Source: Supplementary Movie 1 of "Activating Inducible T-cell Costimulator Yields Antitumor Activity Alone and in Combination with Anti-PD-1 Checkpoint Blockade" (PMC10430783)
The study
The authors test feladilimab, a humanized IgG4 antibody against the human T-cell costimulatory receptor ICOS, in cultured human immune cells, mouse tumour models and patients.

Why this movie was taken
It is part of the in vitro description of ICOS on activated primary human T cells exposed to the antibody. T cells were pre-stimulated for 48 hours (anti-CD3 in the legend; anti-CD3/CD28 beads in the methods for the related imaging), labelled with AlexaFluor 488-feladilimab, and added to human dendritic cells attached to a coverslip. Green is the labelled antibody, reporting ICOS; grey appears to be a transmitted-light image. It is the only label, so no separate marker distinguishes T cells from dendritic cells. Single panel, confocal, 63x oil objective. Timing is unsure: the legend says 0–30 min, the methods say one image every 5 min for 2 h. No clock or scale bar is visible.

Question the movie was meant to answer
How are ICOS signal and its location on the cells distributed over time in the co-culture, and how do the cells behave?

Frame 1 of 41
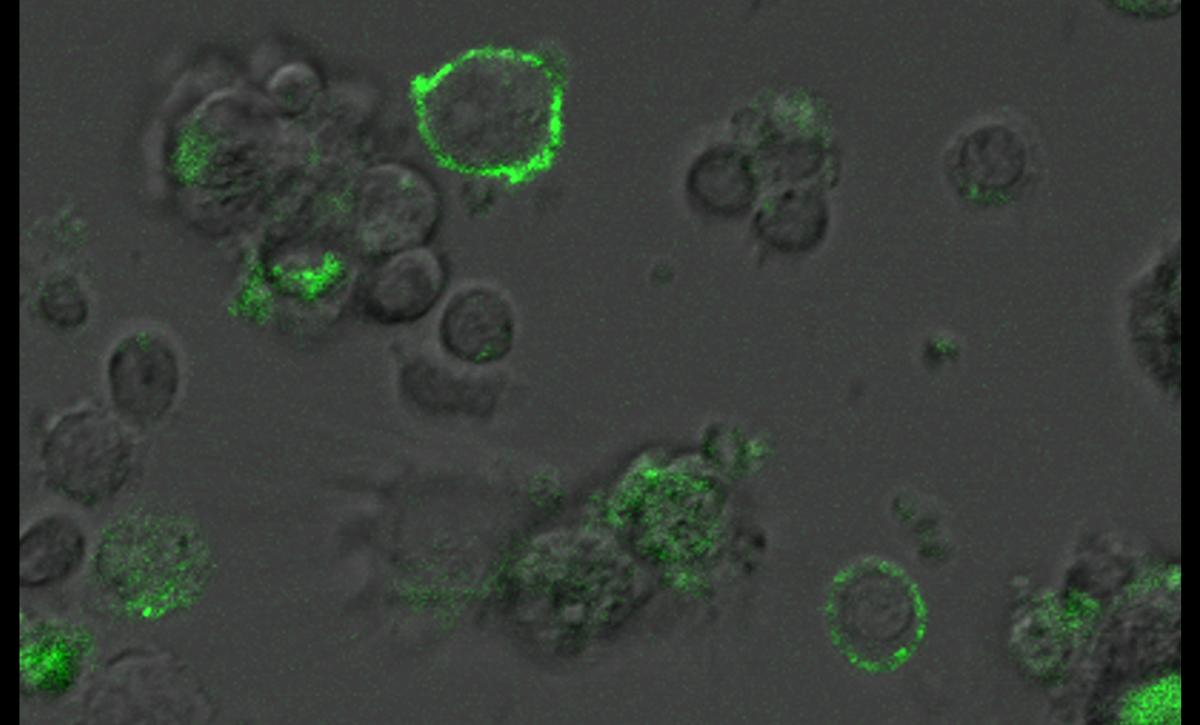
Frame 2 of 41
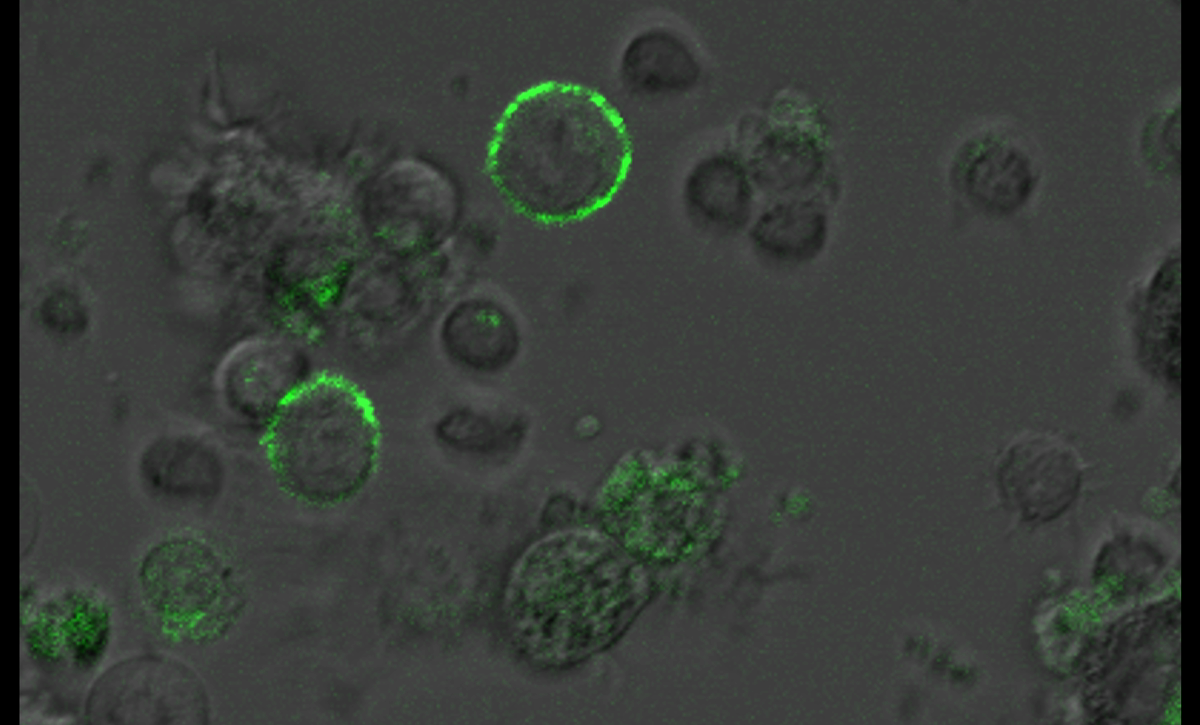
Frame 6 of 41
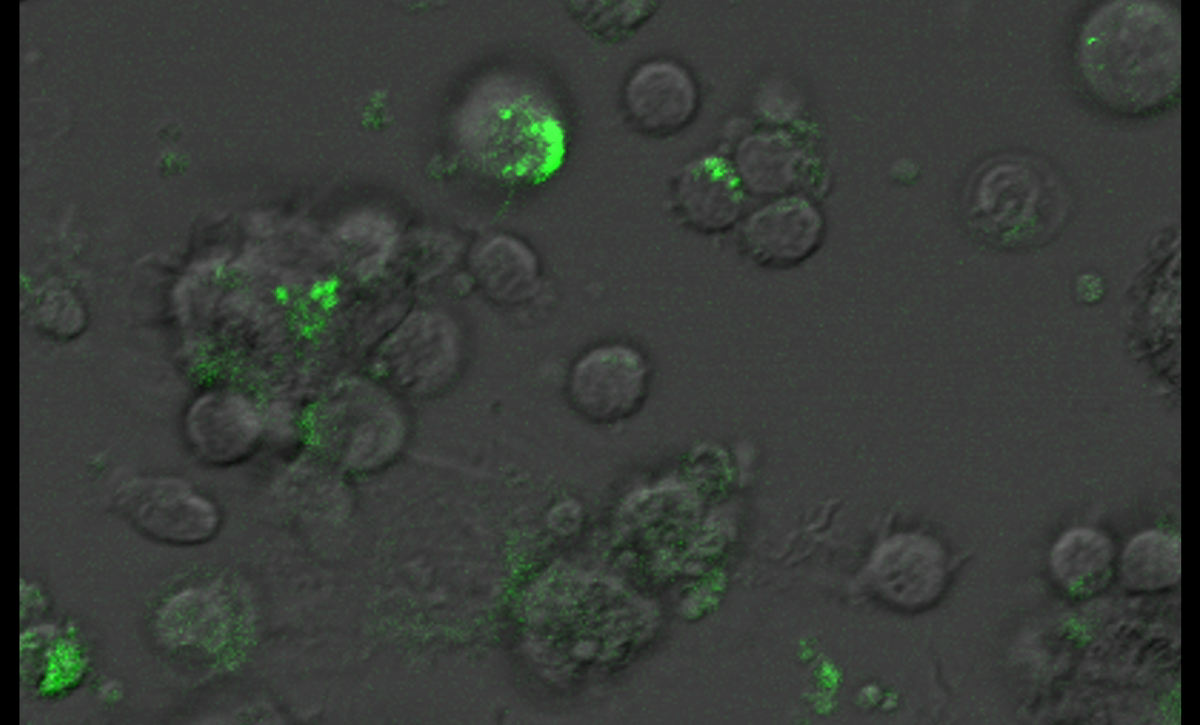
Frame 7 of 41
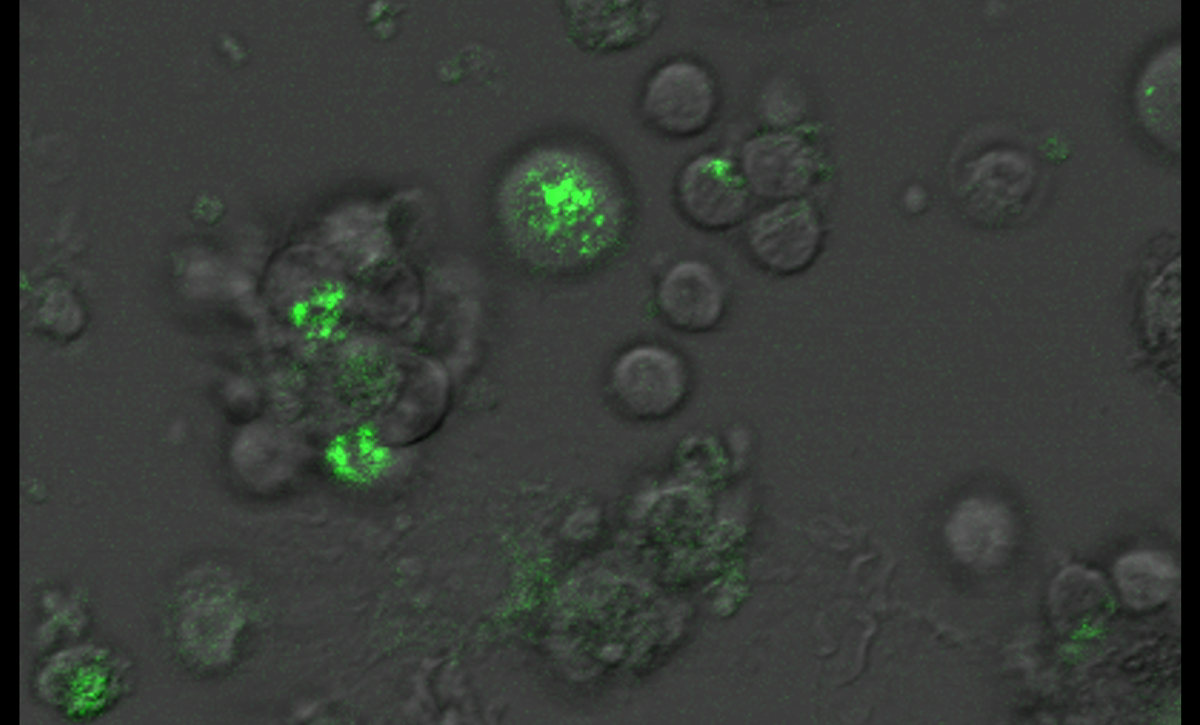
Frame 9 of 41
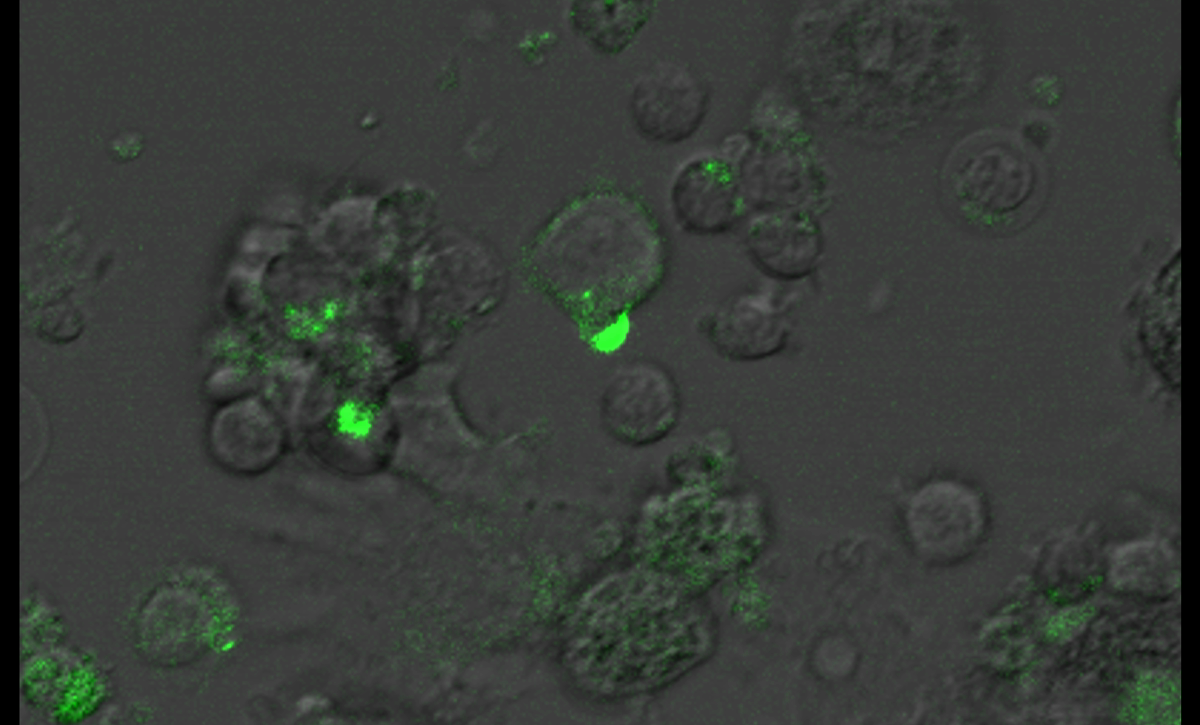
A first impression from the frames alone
ICOS condenses in several separated cells in the same short window, as if by a shared trigger. The frames show the blast going from a nearly continuous rim (1-2) to a beaded rim (4), coarse clumps (6-7) and one dense cap (9). Over the same images the second positive cell probably goes from rim to one dense spot, and a weakly labelled trio cell gains bright puncta (6-9). These cells have different neighbours, so a contact cue would not be expected to synchronise them. Bivalent antibodies are known to cap lymphocyte receptors through actin flow, and cooling slows this. I infer a common start, such as warming on the stage or antibody binding reaching a threshold. A focus change at frames 6-7 and uncertain tracking of the second cell weaken the claim.

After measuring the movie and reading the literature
Antibody-tagged ICOS gathers into caps after warming
Of three T cells said to gather their antibody-tagged ICOS at the same moment, one clearly does and one probably does; the third follows a focus shift, and the paper's own figure already shows such caps in cells labelled on ice and then warmed.

The tests that would settle this (Fab, cold control, inhibitors, z-stacks, T cells alone) cannot be run on this movie, and the one synchrony test that could be run, on focus, went against one of the three cells. What remains is one confirmed cell, one probable, in one movie.

After 48 hours of stimulation T cells carry ICOS, seen here through the bound antibody. Of 41 frames 25 are distinct; at 5 minutes each they cover two hours, and the claim rests on six of them.

The large blast is the confirmed cell. Half its signal fills 0.078-0.095 of the region in frames 1, 2 and 4, and 0.028-0.034 in frames 9, 11 and 12. Polarity rises from 0.15-0.21 to 0.60-0.68, and is still 0.72-0.73 at matched focus in frames 29 and 34. A weakly labelled comparison cell shows that polarity alone can swing (0.06-0.78), but its half-signal area never falls below 0.086. The blast's gathering is not one-way: it partly spreads at frames 14-24 (0.35-0.54). Frames 6-7 cut its surface, so onset is only placed between 10 and 25 minutes.

The second cell probably goes from rim to spot, but is nearly dark in frame 6 inside a crowd. The trio cell's puncta come and go with focus (rho 0.90 over eight images). Other objects are condensed in frames 1 and 4, or first seen punctate at frame 22. Synchrony is thus at most two cells, and chance is open.

The trigger is untested here, but the source supplies the likely one. Its protocols label T cells on ice and move them to 37 C. Figure 2B shows rims at 0 minutes and four arrowed caps each at 15 and 60 minutes; 2C shows two in co-culture; the text says ICOS polarizes within minutes. Cold-held, warmth-released capping by bivalent antibody is established knowledge, with a B-cell example opened (PMC5732150). That the first image coincides with warming is inference.

Contact is not visible for the blast at frames 6-9, in one plane. Ordinary polarization may contribute: the blast is pear-shaped at frame 9, and human T cells cap uropod proteins within minutes of chemokine (PMC3757496).

Nine searches found no live ICOS capping study. The event is nevertheless stated and pictured in the paper, so I score it low. What is left as new is the live course of one cell. A remaining question is whether caps precede contact and are carried to it; the spreading at frames 14-24 speaks against a simple version.

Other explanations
1. Focus shift makes part of the apparent synchrony. For: trio puncta follow focus (rho 0.90). Against for the blast: polarity is high at matched focus in frames 29 and 34, though frames 9-11 themselves are not back at the early focus. 0.7 as the main reason for the trio puncta; about 0.05 for the blast.
2. Contact drives each cap. For: the second cell sits at a cluster; the blast's bright signal later lies at contacts. Against: no contact visible for the blast at frames 6-9 in one plane; Fig. 2B describes T cells without dendritic cells. 0.1 for the blast, 0.3 for the second cell.
3. Ordinary polarization carries ICOS to the rear. For: the second cell's spot looks like the rear of an elongated cell at frames 11-12; the blast is already pear-shaped with the cap on its narrow end at frame 9, which corrects my earlier statement that it is round; human T cells cap uropod proteins within minutes of chemokine (PMC3757496). Against: signal gathers on one side at frame 6 while the outline is round; no uropod marker. 0.35 as a contributor, compatible with antibody capping.
4. Uptake of antibody makes the puncta. Not separable in one plane; 0.2 for cluster and trio puncta.
5. Chance agreement of two cells in a 5-minute series. Cannot be excluded with n = 2; 0.3.

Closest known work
Nearest: PMC10430783 (source; opened, passages read): same antibody, same rim-to-cap change in several cells after a common shift from ice to 37 C. Left as new: only the live course of 1 cell, probably 2, including the partial spreading at frames 14-24.
PMC5732150 (opened, passages read): mouse B cells, antibody at 4 C then 37 C caps CD44, with a secondary antibody as cross-linker; same cold-then-warm logic, different receptor, cell and cross-linking.
PMC3757496 (opened, passages read): human T cells, chemokine caps flotillin and PIPKIgamma90 with half-times of about 1 and 2 min; no antibody cross-linking, no ICOS.
PMC7514066 (opened, passages read): ICOS antibody JTX-2011 bound on ice then warmed to 37 C; AKT phosphorylation needs a secondary cross-linker; no imaging of caps in the passages read.
PMC1950497 (not opened, abstract only): antibody-induced patches and caps of a viral antigen.
The nine searches returned no live single-cell study of ICOS capping; classical capping papers were not found there and are cited only as established knowledge.

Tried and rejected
All 41 frames as time points: rejected, 16 are copies. Trio puncta as an independent third cell: rejected, they follow focus. Clumps of frames 6-7 as a stage of capping: set aside, the plane cuts the cell surface. Polarity R and sector count as sole evidence: rejected, a weakly labelled comparison cell varies as much; half-signal area kept. One-way capping of the blast: rejected, it partly spreads at frames 14-24. Round blast at cap formation: corrected, it is pear-shaped at frame 9. Small ring cell of frame 1 as the second cell: undecided, it would have to move about 600 px in one interval. R for the second cell: not informative, its spot lies near the region's centre.

